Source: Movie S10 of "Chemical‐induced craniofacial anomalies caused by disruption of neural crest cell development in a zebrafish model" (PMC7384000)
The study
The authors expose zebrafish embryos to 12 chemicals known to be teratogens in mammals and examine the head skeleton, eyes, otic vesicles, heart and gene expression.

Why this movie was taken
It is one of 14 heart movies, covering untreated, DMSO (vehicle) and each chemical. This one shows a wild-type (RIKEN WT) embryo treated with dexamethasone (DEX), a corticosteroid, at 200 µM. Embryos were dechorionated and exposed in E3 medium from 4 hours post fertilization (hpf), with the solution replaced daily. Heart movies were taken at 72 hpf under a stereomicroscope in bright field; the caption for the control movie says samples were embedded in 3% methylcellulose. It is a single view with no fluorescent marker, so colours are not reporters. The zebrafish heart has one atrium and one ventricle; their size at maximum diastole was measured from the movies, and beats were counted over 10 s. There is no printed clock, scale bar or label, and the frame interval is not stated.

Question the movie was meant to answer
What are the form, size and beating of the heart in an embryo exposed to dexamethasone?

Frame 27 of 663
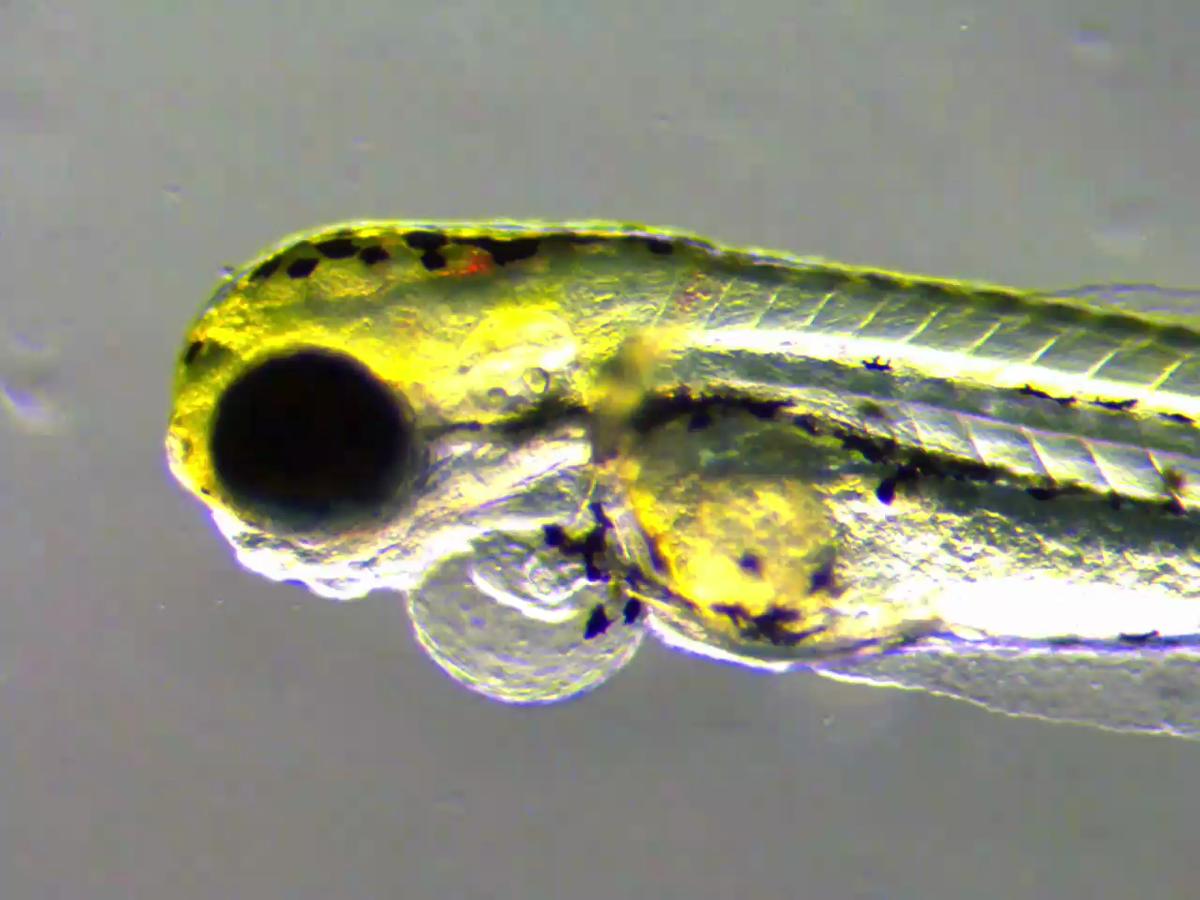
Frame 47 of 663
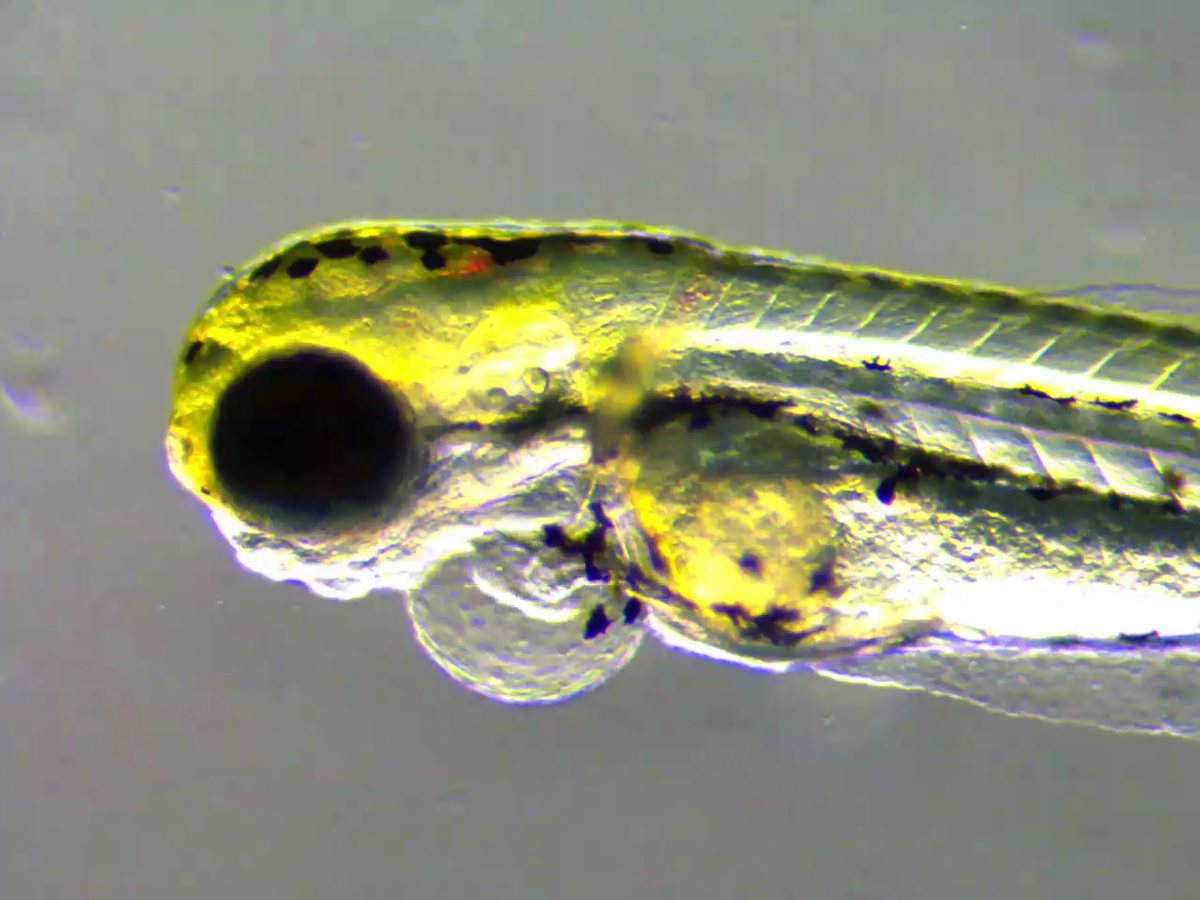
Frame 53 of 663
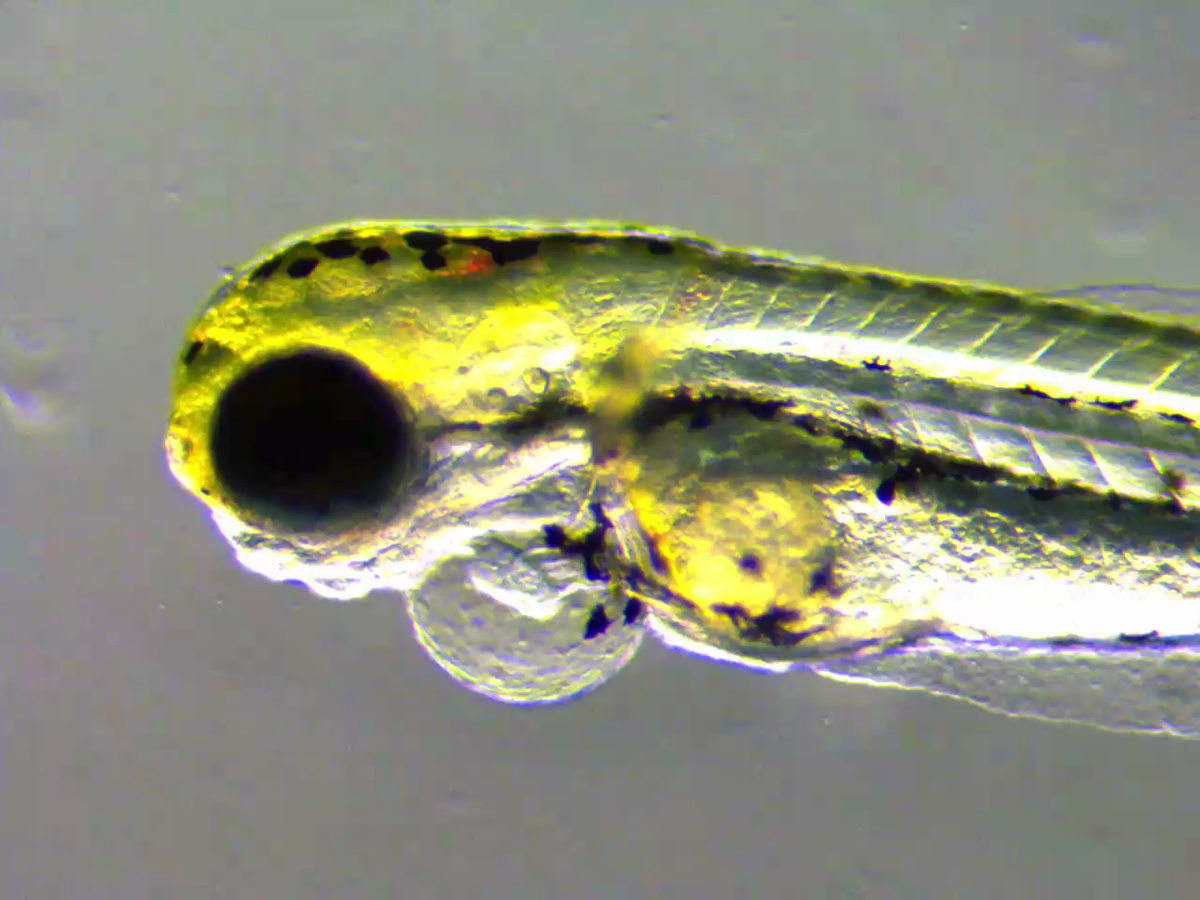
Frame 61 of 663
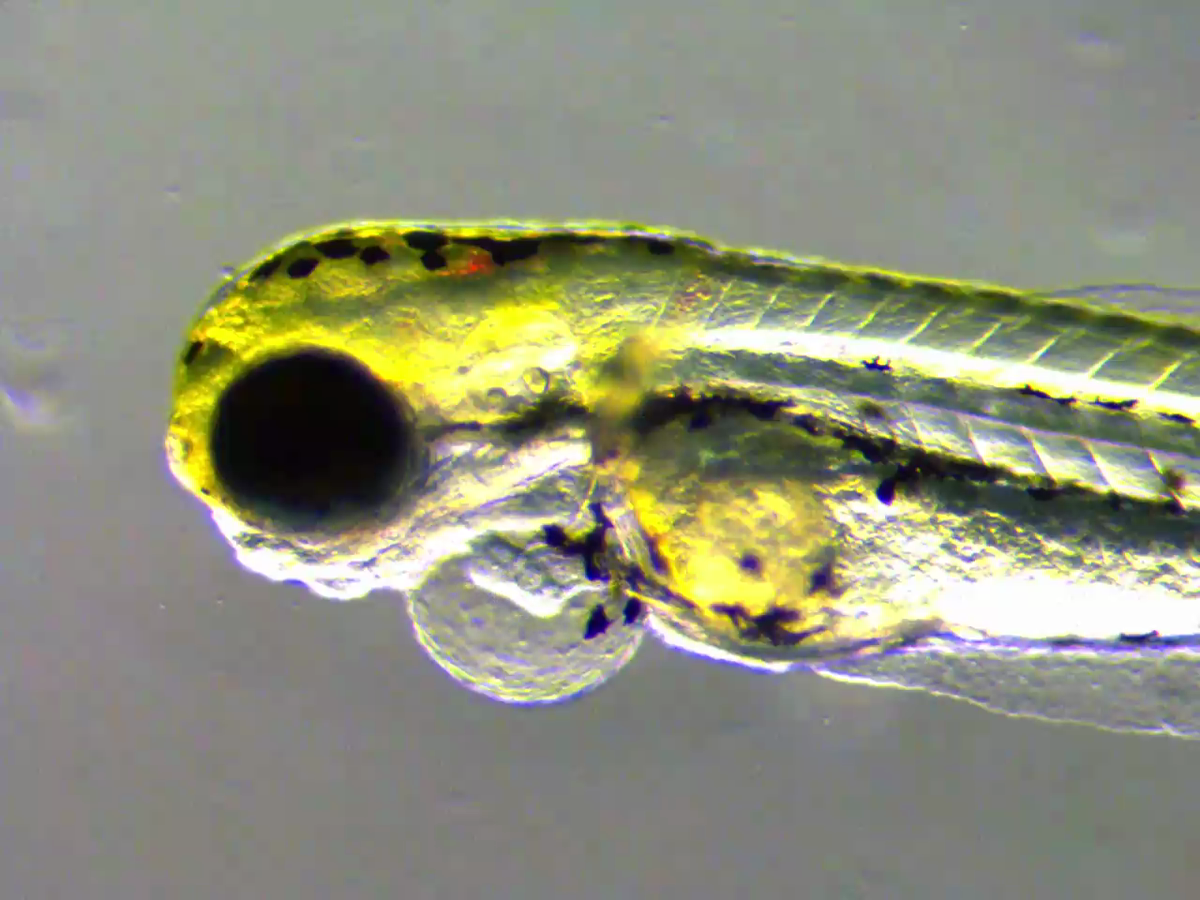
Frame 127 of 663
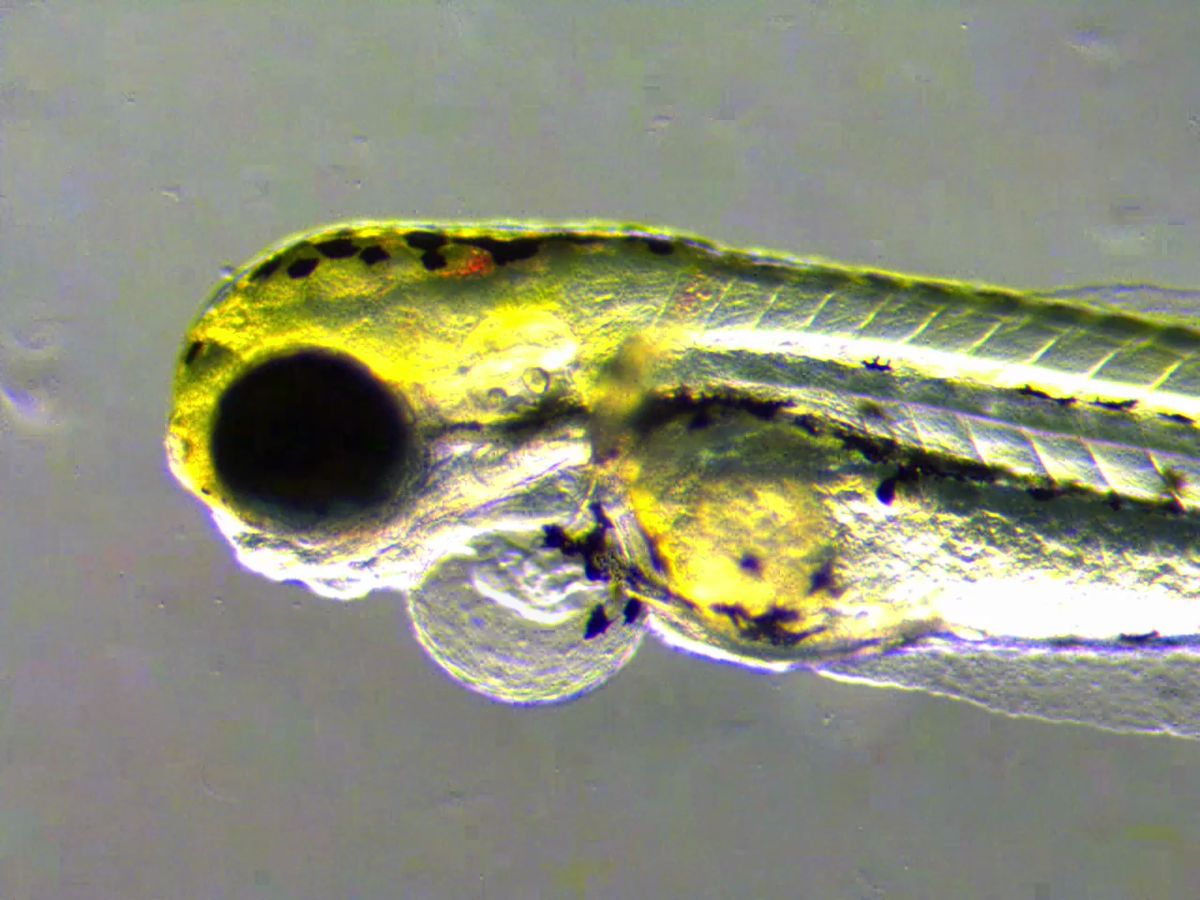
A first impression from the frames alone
A regular, coordinated heartbeat is uncoupled from any visible circulation. Seen: according to the notes, 32 beats of about 19.4 frames occur with none missed, yet the heart never takes on a haemoglobin tint and no cells pass in the trunk vessels. Both are reported as plain in the control recordings. Known: zebrafish larvae can survive for days on diffusion, and the pacemaker does not need flow. Inference: the treated larva's defect lies in filling, ejection, vessel connection or red-cell supply, while rhythm generation and conduction are spared. Counting beats and measuring chamber size, the study's readouts, could miss this. One larva cannot assign it to dexamethasone.

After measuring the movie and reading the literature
Normal heartbeat but no visible blood flow
In the single filmed zebrafish embryo treated with dexamethasone, the heart beats regularly at a control-like rate but no blood cells can be seen moving in the trunk, and two spots that look like blood sit still in the head and front muscle blocks.

Whether dexamethasone causes this cannot be tested here: there is one treated embryo, no blood or vessel marker and no tracer. What can be tested is what the embryo does, and the observation holds.

After a frozen opening its heart makes 32 beats about 19.4 frames apart, none missed, against 18.8 in the untreated and 20.9 in the DMSO embryo. Front, lower and rear heart regions share that rhythm with no sign of 2:1 block; the delay from atrium to ventricle was not resolved, so 'conduction spared' is only partly shown.

A normal 72-hpf heart sends pink, cell-rich blood down the trunk. Here trunk motion peaks at 0.14 grey levels, against 4.1 and 4.0 in the two controls and 3.8 under caffeine. The measure sees flow in 3 of 3 embryos that have it. An approximate check against video compression stays flat. The moving heart has no median red tint, though 8% of its pixels are slightly red against 57-58% in controls. One fixed flicker in the trunk shows no travelling cells, but a weak pulse there, or unstained plasma flow, cannot be excluded.

The first reader missed a clue. Two red patches sit still, in the hindbrain roof and an anterior somite. No other opened embryo has such strong dorsal red, though retinoic acid has a weak area. If this is blood, red cells were made and then leaked or were trapped, which counts against a complete failure of supply. Leakage itself is inferred from colour.

The state is not special to this drug. Both other oedematous embryos opened, retinoic and salicylic acid, beat regularly without trunk flow. The retinoic-acid embryo also keeps a DMSO-like rate, 21.5 frames; the salicylic-acid embryo is slower and holds a red pool rocking at its heart inflow. I therefore read the finding as circulatory failure accompanying severe heart malformation. Which came first, oedema, bleeding or poor pumping, is unknown.

The paper plots area and rate, where dexamethasone is not significantly changed. I found no statement on circulation. Its dexamethasone panel appears to be the filmed embryo, so it adds no second case. The retinoic-acid movie beats faster than its plotted group mean, a warning that one movie may not represent a group.

The pattern is known: PCB126 cuts flow, red-cell passage and output with unchanged heart rate. Against a simple drug effect, 100 µM dexamethasone from 24 hpf left rate unchanged but raised output. My limited searches found no report of lost flow under dexamethasone. Verdict: real, n=1, a new example of a known kind. Scoring flow and still red patches in many treated siblings would decide.

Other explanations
1. Few circulating red cells after bleeding or pooling, plasma still pumped. For: strong wall motion, colourless heart, still red patches, no inflow pool. Against: nothing decisive; needs tracer. 0.25.
2. Red cells hardly made. For: very little red overall. Against: the two red patches, if blood. 0.08.
3. Imaging or compression hides real flow. For: brighter body, 64 near-duplicate kept frames against 27-31 in the first three comparison movies (some are the frozen opening). Against: refresh-frame test flat, CAF shows flow at similar saturation, heart colourless. 0.05.
The next two concern origin, not mechanism, and overlap with the above.
4. Effect specific to dexamethasone. For: absent in 1 DMSO embryo. Against: RA and SA show it too; published 100 µM dexamethasone raised output. 0.15.
5. Chance defect or damage in this embryo. For: n=1. Against: authors chose it as the example; the Fig. 8A DEX panel has the same pigment-cell pattern and appears to be the same embryo, so it is not independent support. 0.15.

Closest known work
Nearest, PMC6429282 (opened): PCB126 gives pericardial oedema, circulatory failure, fewer red cells in the tail aorta and lower output with unaltered heart rate at 3 dpf; some ventricles contracted with no blood passing. It cites the same for TCDD. Same pattern, measured in groups; different chemical. Left as new here: one dexamethasone example with two still red patches.
PMC12448204 (opened): RIKEN RW zebrafish, blood-cell reporter; blood-flow defects after VPA, warfarin, MTX at 2 dpf with loss of rhythmic contraction. No dexamethasone keyword hit.
PMC4562295 (opened): dexamethasone 100 µM, 24-120 hpf; rate unchanged, stroke volume and output GREATER. Same drug, opposite output; lower dose, later start and age.
PMC3197495 (search abstract only, not opened): beta-lapachone causes heart defects by killing erythrocytes and endocardium.

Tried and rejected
My earlier idea that dexamethasone is unusual in keeping the beat: rejected, RA also keeps a DMSO-like period without flow. Real flow at x 750-830: unproven, fixed flicker, correlation 0.10. Compression hiding flow: refresh-frame test flat but loose. Atrium seeming to beat at double rate (harmonic): resolved, the beat frequency dominates in both posterior boxes. Phase map for chamber delay: uninformative. Fig. 8A as independent support: rejected, apparently the same embryo. First motion script failed for memory. Searches for circulation loss under dexamethasone: no direct match.

